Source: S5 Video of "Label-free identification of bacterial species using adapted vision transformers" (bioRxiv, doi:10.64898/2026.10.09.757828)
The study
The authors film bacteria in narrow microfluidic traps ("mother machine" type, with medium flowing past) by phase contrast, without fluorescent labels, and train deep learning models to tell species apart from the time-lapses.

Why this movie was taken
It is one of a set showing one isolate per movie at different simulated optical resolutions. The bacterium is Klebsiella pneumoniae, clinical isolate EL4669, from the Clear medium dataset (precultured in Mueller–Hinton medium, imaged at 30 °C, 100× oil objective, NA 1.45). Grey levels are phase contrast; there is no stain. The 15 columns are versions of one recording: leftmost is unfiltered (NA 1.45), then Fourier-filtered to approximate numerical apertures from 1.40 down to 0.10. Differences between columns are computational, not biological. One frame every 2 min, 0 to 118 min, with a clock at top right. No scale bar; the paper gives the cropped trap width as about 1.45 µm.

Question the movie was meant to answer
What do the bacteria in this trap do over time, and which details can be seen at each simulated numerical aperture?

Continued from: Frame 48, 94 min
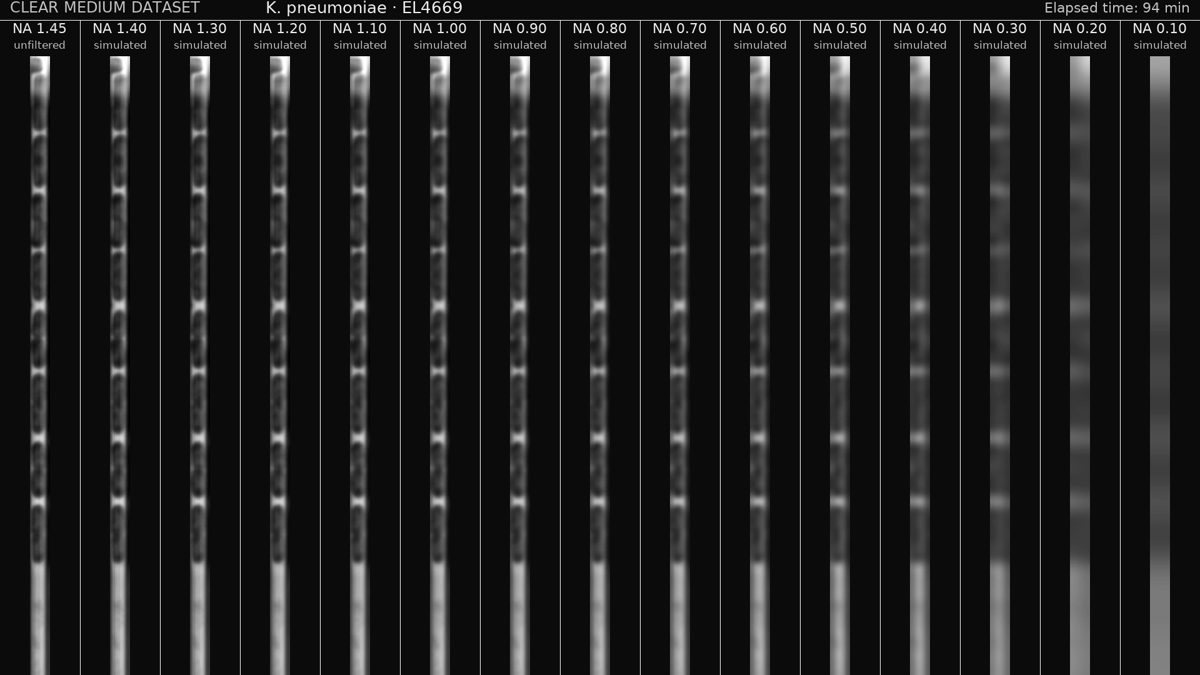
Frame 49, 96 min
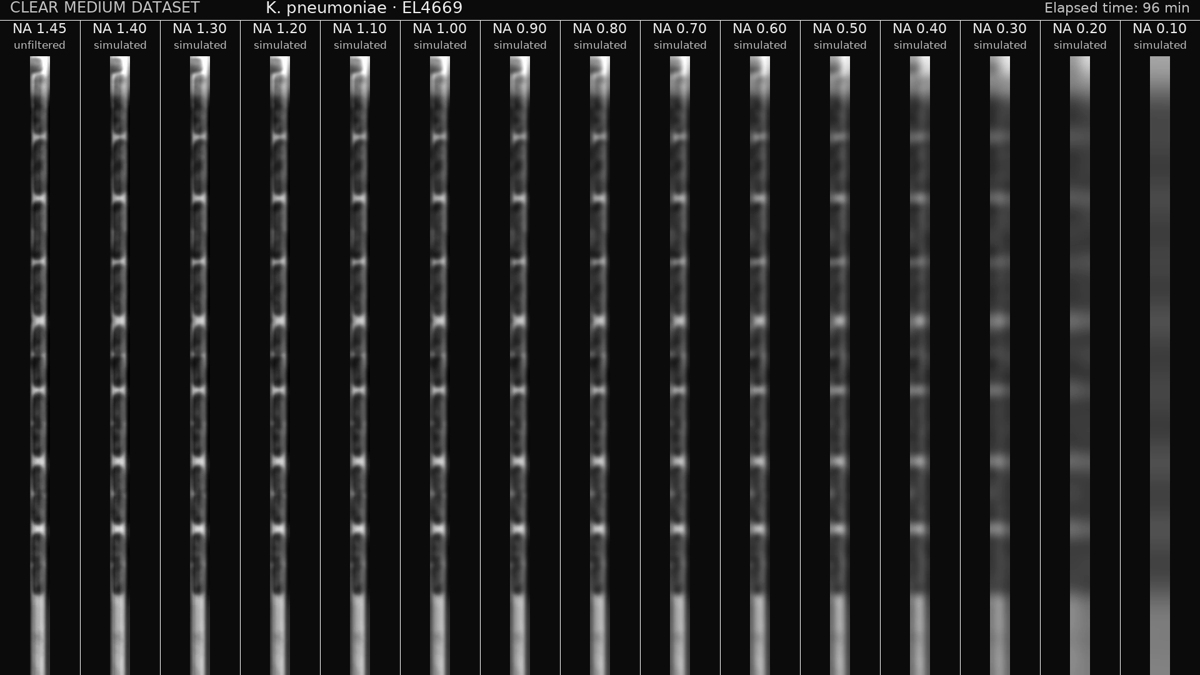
The inner daughter of the third cell has now begun its third round of division, which confirms the suspicion at 94 min: the two flank marks have joined into a thin, pale band across midcell. Septal wall is probably growing inward under FtsZ control, although the daughters remain closely joined. The seventh cell gains a sharper one-sided notch and a faint line, almost exactly at midcell. Its two neighbours, including the fifth cell's slightly longer sister, show only weak flank marks at similar positions.

The outer four cells are about 5.0–5.4 µm long, against roughly 4.5–4.7 µm for the inner four, which show no definite new septa. Size therefore helps predict which cells divide next, but not their exact order. Onset near 5 µm resembles the previous round, suggesting that division size is levelling off.

The file lengthens by about 6% in 2 min, doubling in 22–23 min, and pushes the front 2.3–2.4 µm outward. The fifth cell's band fades near NA 0.5; the seventh's notch near 0.7.

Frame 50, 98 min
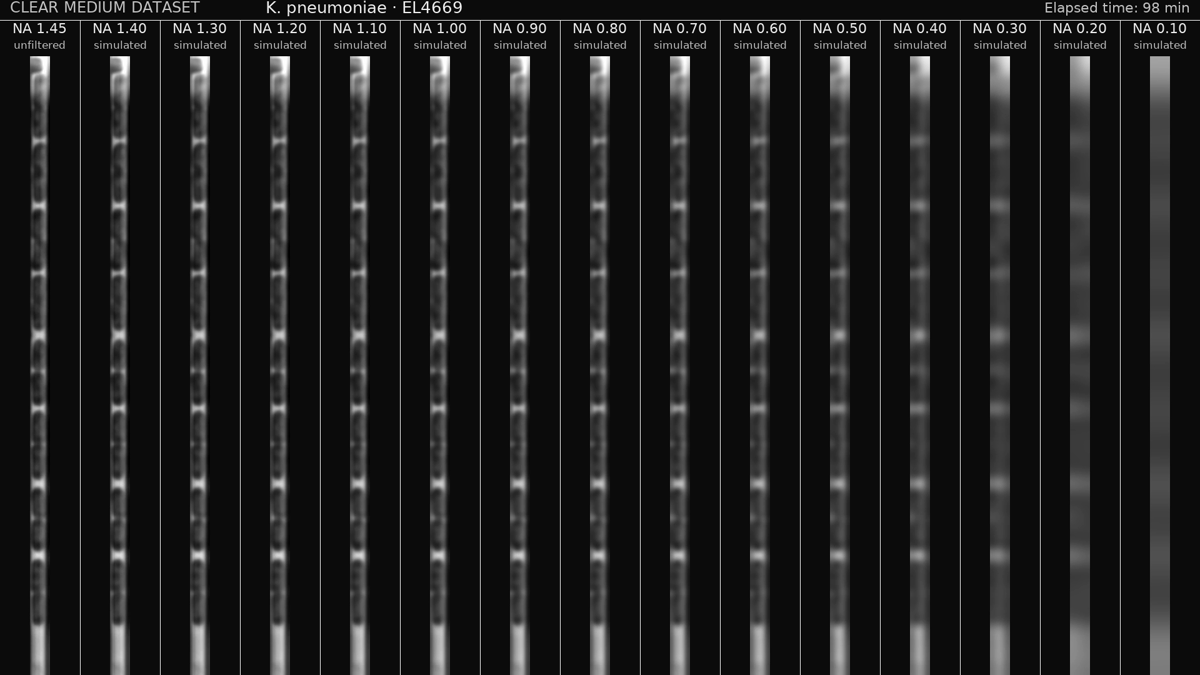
The third round of division is spreading through the outer half of the lineage. In the fifth cell, the thin septal band of 96 min has become brighter and notched at both flanks, so septal wall is probably closing inward, although no wide gap separates the daughters. Its sister, the sixth cell, now has a faint line joining its flank marks, which puts it only about 2 min behind. The seventh cell's one-sided notch is extending into a band, and the outermost cell has weak marks on both flanks. All four sites remain near midcell, again consistent with Min-like placement.

The inner four cells have patchy interiors but no definite septa. Even the third, now about 5 µm long, has none, so length alone does not set the moment of division.

Growth continues through septation: the file lengthens by 5–6%, doubling in about 24–26 min, indistinguishable from the earlier rate given the error, and the front advances about 2.1 µm.

The fifth cell's septum persists to about NA 0.4; the sixth's and seventh's fade near 0.7–0.6.

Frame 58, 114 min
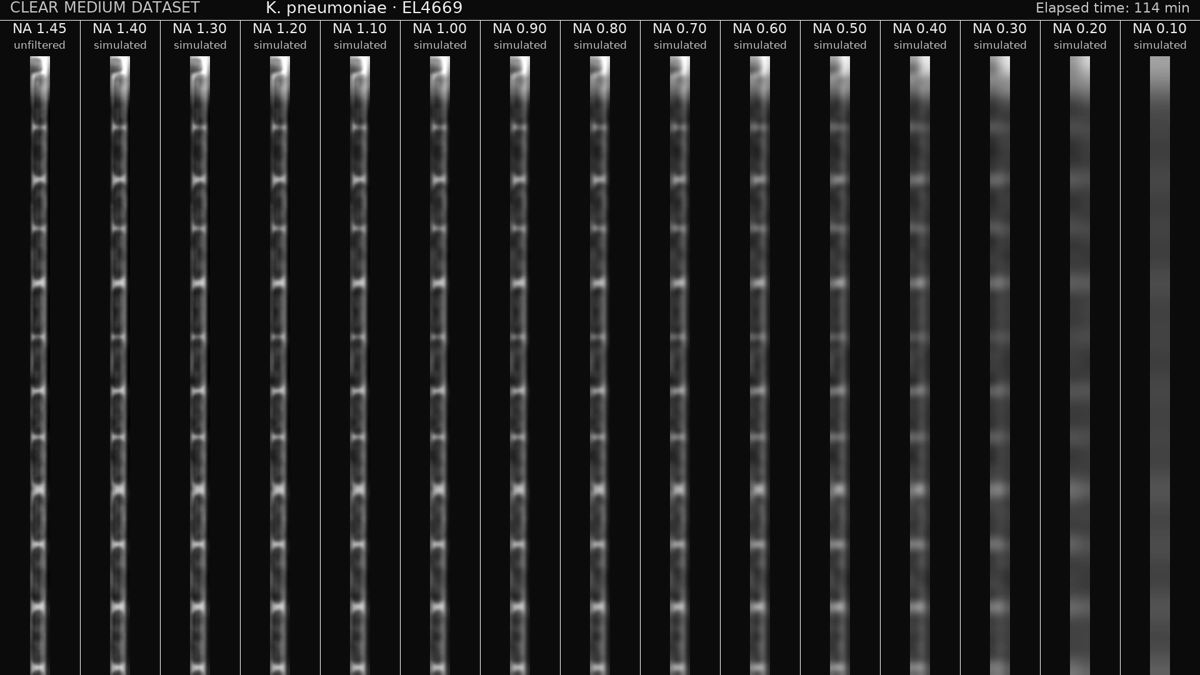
The third round of division has spread to the inner half of the lineage within a few minutes of the outer half. The third cell starts first, with flank marks at about 100 min; the innermost has a thin band by 102–104, the fourth by 104 and the second last, by about 106. All four were therefore septated near midcell well before 114 min, and the order does not follow distance from the trap's stop. By 114 the third cell's septum, although the first to start, is the faintest of the four and the fourth's is the brightest, again suggesting that septation rate, as well as onset, varies.

Growth stays exponential: the inner four cells lengthen by about 60% in 16 min, doubling in roughly 24 min, with similar expansion of the innermost cell beside the stop. Neither confinement nor crowding visibly starves it, though medium may also reach it past the stop. Their growth pushes the fourth–fifth boundary about 11 µm outward, and the seventh and eighth cells pass out of view. The sixth cell's septum, now bright, is at the edge, so whether lost cells enter the flow is not seen.

The fifth cell's daughters have separated by a bright gap, visible to NA 0.3; the third cell's septum fades near 0.5–0.4.

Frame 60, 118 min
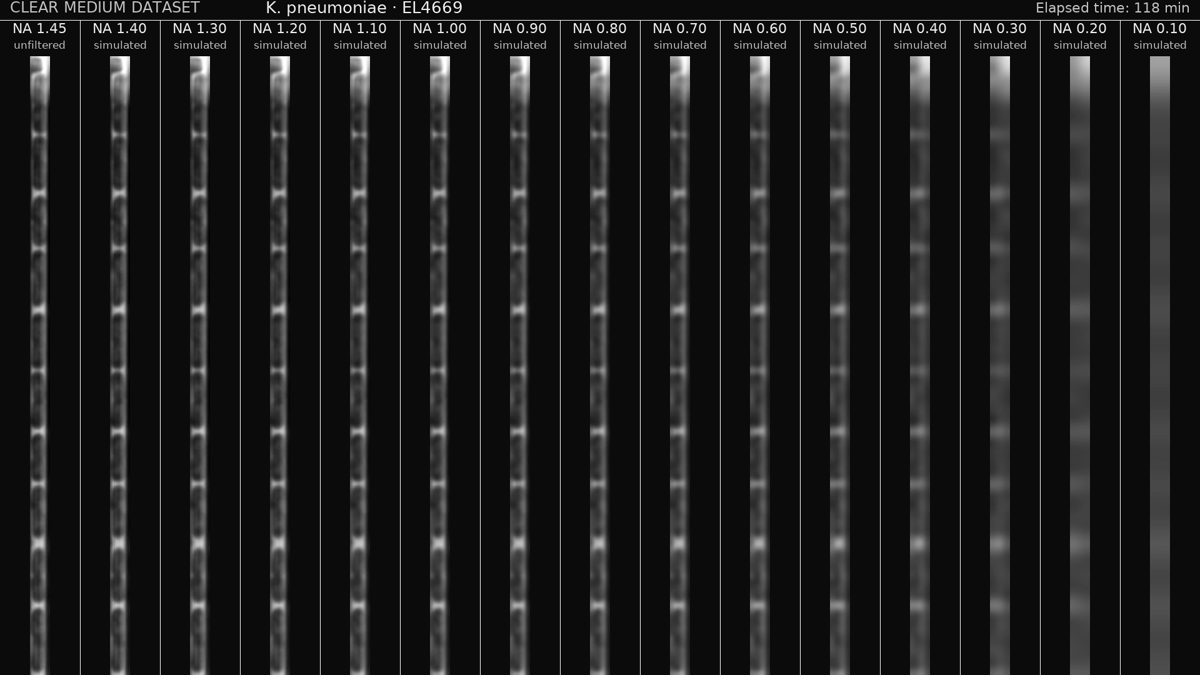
The lineage keeps growing exponentially, and no definite new division begins. The inner four cells, each with a midcell septum, lengthen by about 13% in 4 min, doubling in roughly 23 min, and push their boundary with the fifth cell about 4 µm outward. The fifth–sixth boundary reaches the edge of view and the sixth cell is lost, leaving ten daughter compartments.

Older septa do not simply open first: the third cell's, which began at about 100 min, remains as faint as the innermost's, while the second's and fourth's, which began a few minutes later, are brighter. Septal closure or hydrolase splitting therefore seems to proceed at different rates.

The fifth cell's daughters span about 4.4 and 4.8 µm between gap centres, approaching the roughly 5 µm at which the previous round began. The inner one may show weak flank marks at midcell, close to the expected 20–22 min cycle, but a fourth round is not established.

The fourth–fifth gap persists faintly to NA 0.2, while the third cell's septum fades near 0.5–0.4. At 0.10, individual cells cannot be resolved.

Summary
Each *K. pneumoniae* rod lengthens at nearly constant width, divides near midcell and pushes its neighbours toward the open end. Known biology suggests side-wall synthesis, then FtsZ-guided septation and hydrolase splitting, but no molecule is seen here.

The movie starts with a dark cell and, between it and the stop at the trap's inner end, a paler body shown by its growth to be a second cell. Its paleness belongs to the place, not the cell: whatever lies beside the stop looks pale throughout. A gap opens between the two at 6–10 min, so they may be sisters. After a slow start both double in about 30 min, and the outer one shows a possible waist by 46–48 min. Both divide by 64 min, giving four cells. A second round starts at about 72–74 min, and all four have septa by 84 min. The third round starts at 94–96 min in the outer half and has reached all four inner cells by about 106 min.

Doubling time settles near 22–24 min. Outer cells are pushed out of view, leaving ten compartments at 118 min, several still joined by septa. A fourth round is not established.

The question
The movie answers this partly. The time course is clear: cells grow, divide and fill the trap in single file (0, 48, 88, 96 and 118 min). The first cells' relationship, the fate of cells leaving view and the molecular steps remain unresolved.

Detail disappears in order of size. Nucleoid-like mottling and early flank marks fade near NA 0.7–0.6, and thin septa at about 0.7–0.4 depending on maturity (96, 118 min). Separated cells can be counted to about 0.3, with the widest gaps faint at 0.2 (88, 118 min). At 0.10 only the occupied region and its front remain (88, 96 min). These limits are judged by eye, and one trap cannot show whether species are distinguishable.

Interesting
1. Growth speeds up while cells enlarge: the file's doubling time falls from about 40 min in the first 16 min, through about 30, to 22–24 min from roughly 50 min on, and cells reach about 5 µm before the third round. This could be recovery from preculture or loading. The trend is fairly certain, the cause is not. Test: track many lineages after exponential and stationary precultures.

2. Septa mature at different rates. At 118 min the third cell's septum, begun at about 100 min, is fainter than those of the second and fourth cells, which began a few minutes later. Septal synthesis or splitting may vary between cells, although tilt or focus could alter brightness. Confidence is moderate. Test: image FtsZ fusions with a fluorescent cell-wall label, and compare amidase mutants.

3. Cells beside the stop grow about as fast as the others, and movement rises almost evenly along the file (88–92 min). Nutrients therefore seem to reach the innermost cells, and pushing the file does not visibly slow them. In related chips the stop lets medium pass (PMC12416834), so this need not mean diffusion past the whole file; in long dead-end channels, friction can halt *E. coli* growth (PMC5938360). I am fairly confident for this trap and duration. Test: vary trap length, nutrient concentration and flow past the stop, and compare growth by position.

